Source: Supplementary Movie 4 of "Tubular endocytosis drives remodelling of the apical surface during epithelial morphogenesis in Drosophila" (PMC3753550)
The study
The authors film living early Drosophila embryos during cellularization, when a syncytium of about 6,000 nuclei is divided into separate cells by ingrowing plasma membrane over about an hour. They ask how the apical cell surface is reshaped and whether endocytosis plays a part.

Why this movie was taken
It is part of an assay for uptake of a soluble tracer, with no inhibitor or knock-down mentioned. The embryo expresses sec::GFP (white), EGFP fused to the secretion signal peptide of folded gastrulation. It is secreted and fills the extracellular space and perivitelline fluid before cellularization, so GFP inside cells would report fluid taken up from outside. One panel: a single subapical plane, by spinning disc confocal microscopy; the exact depth and embryo region are not stated. There are 280 frames; the printed clock runs from 0.00 to 22.32 min, about 4.8 s per frame if evenly spaced. Scale bar 5 µm.

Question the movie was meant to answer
Is extracellular fluid taken up into the cells during cellularization, does this change over time, and what form do any labelled structures inside the cells take?

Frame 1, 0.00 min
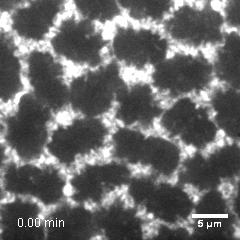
The embryo is a syncytium being partitioned into an epithelium: plasma membrane dips between neighbouring nuclei and grows inward, enclosing each one in its own cell. In earlier work, the apical surface at this stage is thrown into microvilli and folds, a membrane store that is drawn down as the furrows deepen. Endocytosis could help remove that surface, and any vesicle or tubule pinching inward should carry a gulp of outside fluid. Secreted GFP marks that fluid, so labelled structures within the cytoplasm would report uptake, provided they are not simply surface clefts cut by this single plane.

At the start, the GFP sits almost entirely outside the cytoplasm. It fills wide, irregular spaces between the apical bulges, pooling where several meet, and its frayed margins and mottled texture probably reflect protrusions and folds interleaved with fluid. The cell interiors are dark, with only faint specks near some edges and no clear labelled vesicles or tubules, so little uptake is evident yet. Several domains are elongated or waisted, and some neighbours have little or no fluid between them. These may be sister domains from the last syncytial division that are not yet separated at this depth, which would place the embryo very early in cellularization.

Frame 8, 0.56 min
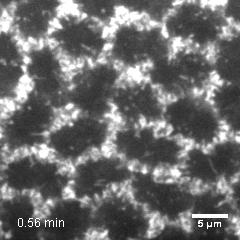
Extracellular fluid now seems to be reaching the cell interiors, in thin tubes as well as specks. Within about ten seconds, sec::GFP marks faint, nearly straight lines inside a few domains that were dark at the start, and by 0.56 min short lines and dots are present in many. In one waisted domain near the centre, a line roughly 2 µm long brightens, shifts over several frames, then has largely faded. This turnover within tens of seconds suggests that the plasma membrane is pulling in narrow, fluid-filled tubules, which then break up, detach or leave the plane. The dots could be vesicles, or tubules cut end-on.

The line across another waisted domain, between its two lobes, is more ambiguous: it could be a tubule or a shallow cleft between unseparated sisters. The fluid margins have also become more broken and frayed, probably because folds and protrusions are moving through this plane, so a small depth shift may expose some of these structures. Scission is not resolved, so open invaginations remain possible.

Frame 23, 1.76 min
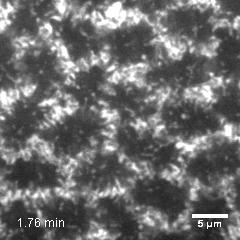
The apical surface is becoming more intricately folded while labelled structures keep appearing inside the cells. Through this interval the fluid pools lose their compact outlines and gain comb-like, radial streaks, so that by 1.76 min fluid reaches between many fine projections and the smooth, dark domain centres have shrunk. This is probably fluid threading between microvilli and folds, though a slightly more apical plane would look similar, so the ragged edges cannot be counted as uptake.

Better evidence for uptake is the discrete sec::GFP dots well inside several domains, which become more common from about 1 min, and the thin lines that come and go near domain edges. Tubules breaking into vesicles would produce both, but no line is seen fragmenting.

The line across the waisted domain lengthens, persists to about 1.4 min, and is gone by 1.76 min. It outlasts the other lines, yet its loss argues against a steadily deepening furrow between sisters; a long tubule or a cleft leaving the plane remains possible.

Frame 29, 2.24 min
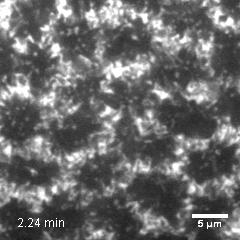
The cells keep drawing outside fluid inward, and some of it now lies far from their borders. In one elongated domain, a compact spot of sec::GFP appears near the centre at about 2.00 min, brightens, and reads as a short streak by 2.16 to 2.24 min. It sits well away from the lateral fluid, so it was probably pulled down from the apical membrane above. The change from spot to streak suggests a tubule lengthening or tilting into the plane, and supports the idea that some dots are tubules cut end-on. It could still be open to the surface.

Fine dots persist in many domains and have multiplied in at least one that was nearly clear at 1.76 min, but they shift too much between frames to follow individually.

Between the cells, the comb-like streaks loosen within about 10 s into loops and wavy threads in places. This speed fits mobile surface protrusions and folds, probably actin-supported, rather than steady furrow growth.

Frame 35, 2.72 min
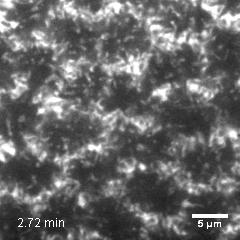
The cells go on forming internal fluid-filled structures, and these last only seconds. The central streak in the elongated domain dims to a speck by about 2.40 min. Near that domain's end, a roughly 1 µm ring of sec::GFP appears, is clearest at 2.48 min, shrinks and is gone by 2.64 min. A simple fluid-filled vesicle should look solid, so the ring may be a curled tubule or fluid around an infolded protrusion, although a defocused vesicle can also look like a ring. In the domain above, a straight line about 3 µm long emerges by 2.64 to 2.72 min, while many fine dots give way to a few, including one broader spot. Vesicle fusion could do that, but so could dots leaving the plane.

Between two domains, sec::GFP forms rungs across the gap at about 2.48 min, which then narrows to a thin seam by 2.72 min. Fluid is probably threading between interdigitating protrusions as the surfaces close up at this depth. No scission is seen.

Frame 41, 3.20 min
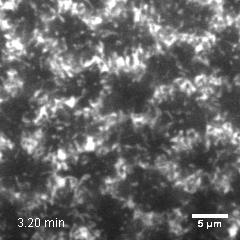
The cells keep exchanging fluid-filled structures on a scale of seconds, and no domain steadily accumulates them. In the domain above the most altered fluid pool, a cluster of dots and paired short lines is distinct at 2.80 min but largely gone by 2.96 min. A thin, bent thread then reaches in from that domain's edge at about 3.04 min and has faded by 3.20 min. Meanwhile the elongated domain below gains short lines and dots, and the smooth, dark domain in the lower centre becomes finely speckled from about 2.96 min. Tubules and vesicles may be forming in different cells at different moments, although small depth shifts between cells could do the same.

Between cells, the fluid is subdivided rather than simply lost. One pool condenses into a bright wedge that lasts about 20 s, probably a pocket left between closing folds, and sec::GFP forms a row of bars along another border by 3.04 min, consistent with fluid between side-by-side protrusions. Scission remains unseen, so internal dots are still only candidate endosomes.

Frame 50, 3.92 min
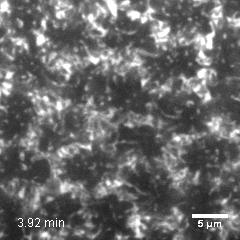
The cells are forming longer tubules, and one shows where its fluid comes from. By 3.36 min a rod of sec::GFP projects from a fluid-filled border into the neighbouring domain. It reaches roughly 3 µm by 3.44 to 3.52 min, thins to a faint line by 3.68 min and is gone by 3.84 min. Because its bright base merges with the border fluid, it was probably an invagination still open to the outside, although a cleft between folds could look the same. It fades without visibly breaking into dots, so collapse, detachment or leaving the plane all fit.

By 3.84 to 3.92 min several domains contain thin lines or arcs, including a bent one about 3 µm long in the lower centre. The curved ones may be tubules bending along the cortex or narrow folds cut obliquely.

Dots persist inside many domains without steady accumulation. Between cells, the row of bars dissolves into a finer mesh while some fluid condenses into bright pockets, suggesting continued remodelling of surface projections.

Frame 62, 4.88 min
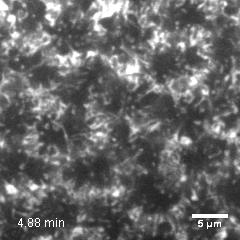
The cells are now drawing outside fluid into more elongated, thread-like shapes, both at their margins and inside. The domain at upper right held mainly fine dots of sec::GFP at 3.92 min. Short rods and curls replace many of them by 4.08 to 4.24 min, followed by a hook about 2 µm long at 4.40 to 4.56 min, and by 4.88 min its centre is nearly clear. Dots may be elongating or joining into tubules, but tubules tilting into the plane would look the same. The clearing again argues against stable storage here.

In a domain left of centre, a wavy thread appears by 4.72 min, and at 4.88 min a bent line about 4 µm long, among the longest so far, runs near the domain's edge. It could be a tubule along the cortex or a deep fold.

Beside the upper-right domain, a round, roughly 1 µm body sits at the fluid margin at 4.40 to 4.56 min, then gives way to straight spikes by 4.88 min. This was probably a fluid pocket reshaped by moving folds, since no release into the cytoplasm is visible.

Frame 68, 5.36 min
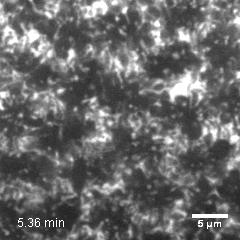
The cells are gathering outside fluid into a larger pocket at one border, and a long tubule now leads off it. At 4.88 min this border, beside the upper-right domain, held a mesh of sec::GFP around a greyer core. Bright bars form there by 5.04 min and merge into a broad, solid pool by 5.28 min. Surface projections probably parted or withdrew, letting fluid fill the gap. Since other pools do not brighten alike, a general focus shift is unlikely, though a local one is not.

By 5.36 min a wavy thread about 4 µm long, with a loop near its base, runs from this pool into the neighbouring domain. Its continuity with the fluid suggests a tubule still open to the outside, or a narrow fold.

The bent line left of centre straightens, shortens to roughly 2 µm and dims by 5.36 min, but it is still there, so some tubules or folds outlast half a minute. In the upper-right domain, a blurred spot or cluster stays visible from about 5.12 min, a candidate endosome, but no scission is seen.

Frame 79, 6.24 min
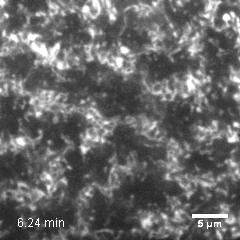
The cells are dispersing the large fluid pocket, while one tubule or fold proves unusually durable. The solid pool of sec::GFP loosens by 5.68 min and is mostly a fine mesh around a small bright core by 6.24 min, so it lasted under a minute. Protrusions or folds probably moved back into the gap; the wavy thread leading off it merges into the frayed margin.

A thin spike from this pool into the domain below is gone by 5.68 min, when several bodies of about 1 µm, some elongated, lie there. The spike may have broken into vesicles, but no break is seen. A few compact spots remain near that margin to 6.24 min, while the domain's centre clears.

Left of centre, the line seen since about 4.8 min is faint at 5.44 min, then lengthens in the same place and direction to roughly 4 µm by 5.68 min. It brightens to about 6.00 min and is gone by 6.16 min. If this is one structure, it lasted about 75 seconds, repeatedly shortening and regrowing before it was lost. A tubule held open to the surface could do this; so could a narrow fold tilting through the plane.

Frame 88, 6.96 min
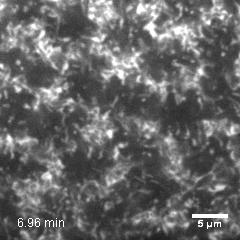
The cells now contain several thin tubules within one domain, and their surface forms the longest fluid-filled line so far. The lower-centre domain stays smooth and dark to about 6.72 min. Fine, nearly straight lines of sec::GFP then appear in it by 6.88 to 6.96 min, probably tubules extending under the cortex.

A line roughly 6 µm long emerges at the same time between this domain and the lower-right one. It follows the edge of a dark domain, meets the fluid mesh at both ends and forks at one, so a narrow cleft or fold between domains fits better than a tubule. A small drop of the apical surface could bring several such folds into plane together.

In the domain between the central pools, a rod about 2 µm long persists from about 6.72 to 6.96 min with no evident link to the border fluid. It is a candidate detached tubule, but could open to the surface above. The upper-right domain keeps exchanging dots and short curls without net filling.

Between cells, fluid gathers into bright bars, then becomes angular. Tapered spikes reach into a neighbouring dark domain by 6.88 min, probably fluid drawn into clefts between moving folds.

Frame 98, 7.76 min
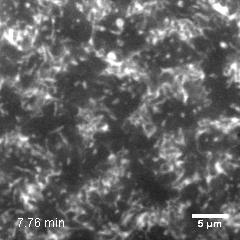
The cells now hold more rounded and dot-like fluid bodies, although their longer threads remain short-lived. The roughly 6 µm line between domains loses its continuity by about 7.36 min and is gone by 7.52 min, which is too brief for a stable cell border. The rod proposed as a detached tubule has vanished by 7.12 min, so it does not show stable storage.

In the domain right of the upper central pool, which was mostly dark at 7.20 min, specks appear by 7.36 min. A nearly straight line about 4 µm long follows near its lower margin at 7.52 to 7.60 min, then is lost into the frayed border by 7.76 min while discrete dots remain. The dots precede the line, so they cannot all be its fragments.

The pool itself condenses into thick bars, then a round body over 1 µm wide, still touching its fluid. A similar body in the domain above looks separate by 7.76 min. It is a candidate large endosome, but a fluid-filled pit open above would look the same, and no pinching off is seen.

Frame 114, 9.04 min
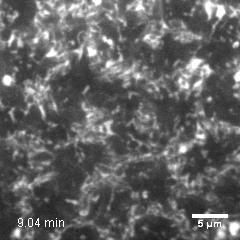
The cells are drawing fluid into radiating, spike-like channels and longer seams, while the rounded bodies prove no more durable than the tubules. In the fluid pool at upper left, sec::GFP passes from oblique bands at 8.00 min to a star by 8.80 to 9.04 min. Its tapered arms, about 2 µm long, reach into the domain below. Their continuity with the pool suggests invaginations or clefts still open outside.

In the dark domain beside it, paired dots give way to small ring-like bodies by 8.40 min, a cluster at 8.80 min and a short isolated rod at 9.04 min. Vesicles and tubules may be interconverting, but these could be successive, unrelated structures.

The large candidate endosome is no longer recognisable by 8.16 min, which weakens the case for stable storage there. By 9.04 min a thin line, roughly 7 µm long, bridges two central pools across a formerly dark gap. It is long enough to be a new cleft between neighbouring domains, though a long fold or tubule remains possible.

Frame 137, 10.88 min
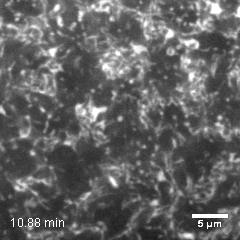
The cells still draw fluid in through threads, but by 10.88 min several contain more discrete, rounded bodies. Two compact sec::GFP spots lie inside the dark central domain at 10.56 min; one similar spot remains at 10.88 min, though I cannot tell whether it is either of them. Fine dots now pepper the domains to the right, and ring-like bodies about 1 to 2 µm wide sit at a border near upper right. The dots are plausible endosomes, but the rings could equally be fluid around infolded protrusions. One frame is too little to show lasting accumulation.

The fluid pool at upper left loses its spikes by 9.36 min, lines the adjacent dark domain at 9.68 min, then loosens into a fine, angular mesh. Moving surface folds probably redistribute the fluid. That domain stays largely clear.

The 7 µm bridging line proposed as a possible new cleft has broken up by about 9.92 min, making a transient fold or tubule likelier. No scission is visible.

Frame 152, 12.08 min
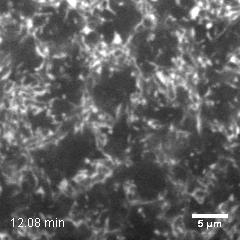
The cells now carry outside fluid mostly in dense, thread-like networks along their borders, while the dots and rings seen at 10.88 min prove transient. In the domain right of the upper central pool, the scattered sec::GFP dots and nearby rings have largely gone by 11.28 min, leaving a smooth, dark interior. This again argues against stable storage there, although rapid recycling or vesicles moving below the plane would also clear it.

The compact pool beside it loosens, and by 11.52 min a rod about 3 µm long reaches from it toward the domain below, probably as an open tubule or narrow cleft. The rod is gone by 11.68 min. Below the cleared domain, wavy, roughly parallel threads crowd together by 11.84 min, then partly thicken into bars by 12.08 min. They fit fluid between packed folds or protrusions, or bundled tubules. Fine lines enter the cleared domain at 11.84 min.

In the lower centre, short rods and spots, distinct at 11.52 to 11.68 min, give way to a largely clear domain by 12.08 min. No scission is visible.

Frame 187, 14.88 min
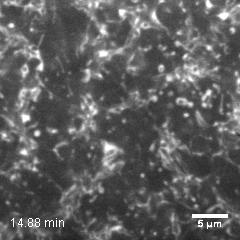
The cells now carry more outside fluid as discrete, rounded bodies, and a few of these last long enough to follow. Small rings of sec::GFP and dots lie inside several domains by 13.44 min. In a left-hand domain, a solid body about 1 µm long stays within roughly 0.7 µm of one spot from about 13.76 to 14.40 min, then dims away. Isolated rounded bodies are commoner from about 14 min than at 12 min.

In the same domain, a swollen, elongated body about 1.5 µm long has a thin strand leading back toward the border fluid at 14.24 min. By 14.32 min it is round, about 1.2 µm wide, with no visible strand, and it remains until 14.72 min. A swollen tubule end pinching off would look like this, the best candidate for detachment so far, but the strand could simply have left the plane. At 14.88 min, spots, beads and a hollow, elongated body about 2 µm long lie right of centre, many with no visible link to border fluid.

Tubules still form: a bent thread about 4 µm long reaches into a left-hand domain at 13.04 min and is gone by 13.44 min.

The dense thread network on the left gives way to a sparser, thicker meshwork. Surface folds and protrusions are probably being drawn down, although a slightly deeper plane would also thin the network and expose more internal bodies.

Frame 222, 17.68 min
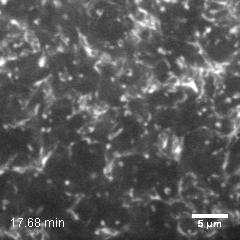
The cells now hold tubules and rounded bodies together, both at their highest density so far. Rods of sec::GFP become more frequent by 15.36 min and longer, curled threads are common by 15.84 min. Across the field, isolated rods and rounded bodies are each roughly half again as dense within the dark interiors by 16.2 to 16.8 min as at 12 min, and bright ones increase most. So larger structures of both kinds are building up in number, rather than vesicles replacing tubules.

Locally, the two forms still trade places. In the left-hand domains, an arched thread about 5 µm long at 16.32 min appears joined by a straight branch, suggesting a branched tubule, although two crossing folds would look similar. Stacked rods occupy this area at 16.72 min, and by 17.20 min it holds several isolated, solid bodies up to about 1 µm wide. Tubules may have broken up or rounded into endosomes, but neither is seen directly, and tubules turning end-on remain possible. Fewer compact bodies remain in this area at 17.68 min, though they stay common elsewhere.

Between cells, the fluid is now mostly in sparser strands and short bars. Surface folds are probably being drawn down. A gradual depth shift could contribute to both changes, by thinning the border mesh and exposing more internal bodies.

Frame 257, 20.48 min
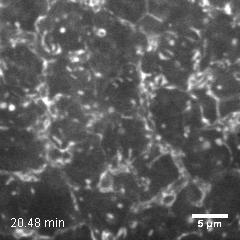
The cells are now pressing together at this depth, so the outside fluid between them is being confined to narrow seams. Broad, tangled sec::GFP patches break into tufts and bars by 18.64 to 19.04 min and thin into branched strands by 19.52 min. By 20.48 min, strands trace partial polygonal outlines, and fine lines meet at three-way corners near the top and right. A thin seam linking two pools above a dark domain lasts from about 19.52 to 20.48 min, longer than most earlier threads, so it is probably a real cell border. Surface folds are probably flattening as furrows take up membrane, although a deeper plane would also sharpen borders.

Inside the cells, solid spots up to about 1 µm wide are frequent to about 19.5 min, then rounded bodies fall by about a third and small dots by a smaller fraction. Uptake may be slackening as the surface smooths, or bodies may be moving out of this plane. Some still persist: a spot about 0.7 µm wide holds its place near the top from about 20.24 to 20.48 min, beside an isolated ring of about 1.3 µm, both away from the seams. These are stronger endosome candidates than rings at borders. The hollow look could mean enclosed membrane, a curled tubule or defocus. No scission is seen.

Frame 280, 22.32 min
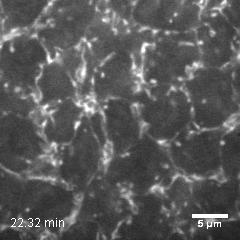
The cells are now resolving into a sheet of separate polygons, with the outside fluid between them drawn into a connected network of seams and corner pools. On the left, a ragged strand of sec::GFP becomes a thicker, nearly continuous border by 21.44 to 21.68 min, then thins to a wavy seam by 22.32 min. Beside it, scattered tufts gather from about 21.1 min into a dense knot, from which branches outline neighbouring domains. Many outlined domains are roughly 5 to 7 µm across. Flattening surface folds and closer lateral contact would explain this, though a slightly deeper plane could contribute.

Inside, the labelled bodies keep thinning out. The isolated ring is not recognisable by 20.80 min, and its neighbouring spot holds its place to about 20.64 min, then fades. A new ring of about 1 µm at 22.00 min is gone by 22.32 min. By then small dots and rounded bodies are both well below half their density at around 17 to 18 min, while rods 2 to 3 µm long have declined much less. Tubular uptake therefore probably continues, at a lower overall level and without visible storage in this plane, although bodies moving deeper would also clear it. Scission remains unseen here.

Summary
The embryo divides its shared cytoplasm into cells by growing plasma membrane inward between nuclei. In earlier work, apical folds and microvilli supply membrane to these furrows, and actin-based apical protrusions are cleared through dynamin- and Rab5-dependent endocytosis in cellularization (PMC12839969). At 0.00 min, sec::GFP fills wide spaces between bulging domains whose interiors are almost dark. By 0.56 min, thin lines and dots appear inside many domains, probably fluid-filled tubules and vesicles from the apical membrane, and dots multiply to about 5 min. Most threads last seconds to half a minute, but one probably lasts about 75 seconds, while fluid pools break into combs, spikes and mesh, consistent with mobile protrusions and folds. Rounded bodies of about 1 µm and rods become steadily more frequent to 16 to 19 min, then thin out. From about 19 min, fluid between cells is drawn into strands, and by 22.32 min into seams and corner pools outlining polygons. The apical surface has probably flattened as neighbours pressed together, although a shift to a deeper plane could contribute.

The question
Outside fluid does reach into the cell territories, and this changes over time. Per area of dark interior, isolated dots rise from about 1 to 10 or 11 per 100 µm² in the first 5 min, then slowly decline to about 4 at the end. Rounded bodies and rods start near zero, reach roughly 4 and 3 per 100 µm² by about 16 to 17 min, and end near 1.7 and 2. So the label moves from small dots toward larger bodies and tubules together, then falls as the surface smooths. These counts do not separate closed endosomes from clefts, and a thinning border mesh or a drift in depth could add to the trend. The labelled forms are straight or bent tubules, dots, solid bodies and occasional rings. The rod at 3.36 to 3.52 min joins border fluid, so some tubules are probably open invaginations. The best candidate for detachment is the tailed body at 14.24 min, which is round and isolated by 14.32 min and lasts to 14.72 min. One plane cannot prove that it pinched off.

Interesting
1. Several domains fill with dots or threads and then clear within a minute, for example at upper right between 3.92 and 4.88 min. Cells may recycle fluid or move vesicles deeper. I am fairly sure of the clearing, but not of the cause. In the study's sagittal wild-type movie, one bright sec::GFP body travels roughly 9 µm inward in about a minute, so movement out of a subapical plane is realistic. Fast volumetric imaging with Rab5 and Rab11 markers would test this.

2. Rods and rounded bodies rise together, and a swollen, tailed body rounds up at 14.24 to 14.32 min. Tubule ends may swell and pinch off as endosomes, but my confidence is low to moderate, because tilting could give the same view. The study's Rabankyrin-RNAi movie shows long sec::GFP tubules, some with swollen ends, reaching inward from the apical fluid. Comparing that knock-down with a dynamin block (*shibire*-ts), using a membrane marker in fast 3D, could separate tubule formation from tubule resolution.

3. Neighbouring domains become active at different times: the lower-centre domain stays dark to about 6.72 min, then gains several lines by 6.96 min. Uptake may occur in local bursts, perhaps set by cortical actin or tension. Confidence is low to moderate, since a local height change could mimic this. Imaging sec::GFP with F-actin and tracking surface height in each cell would help separate these.

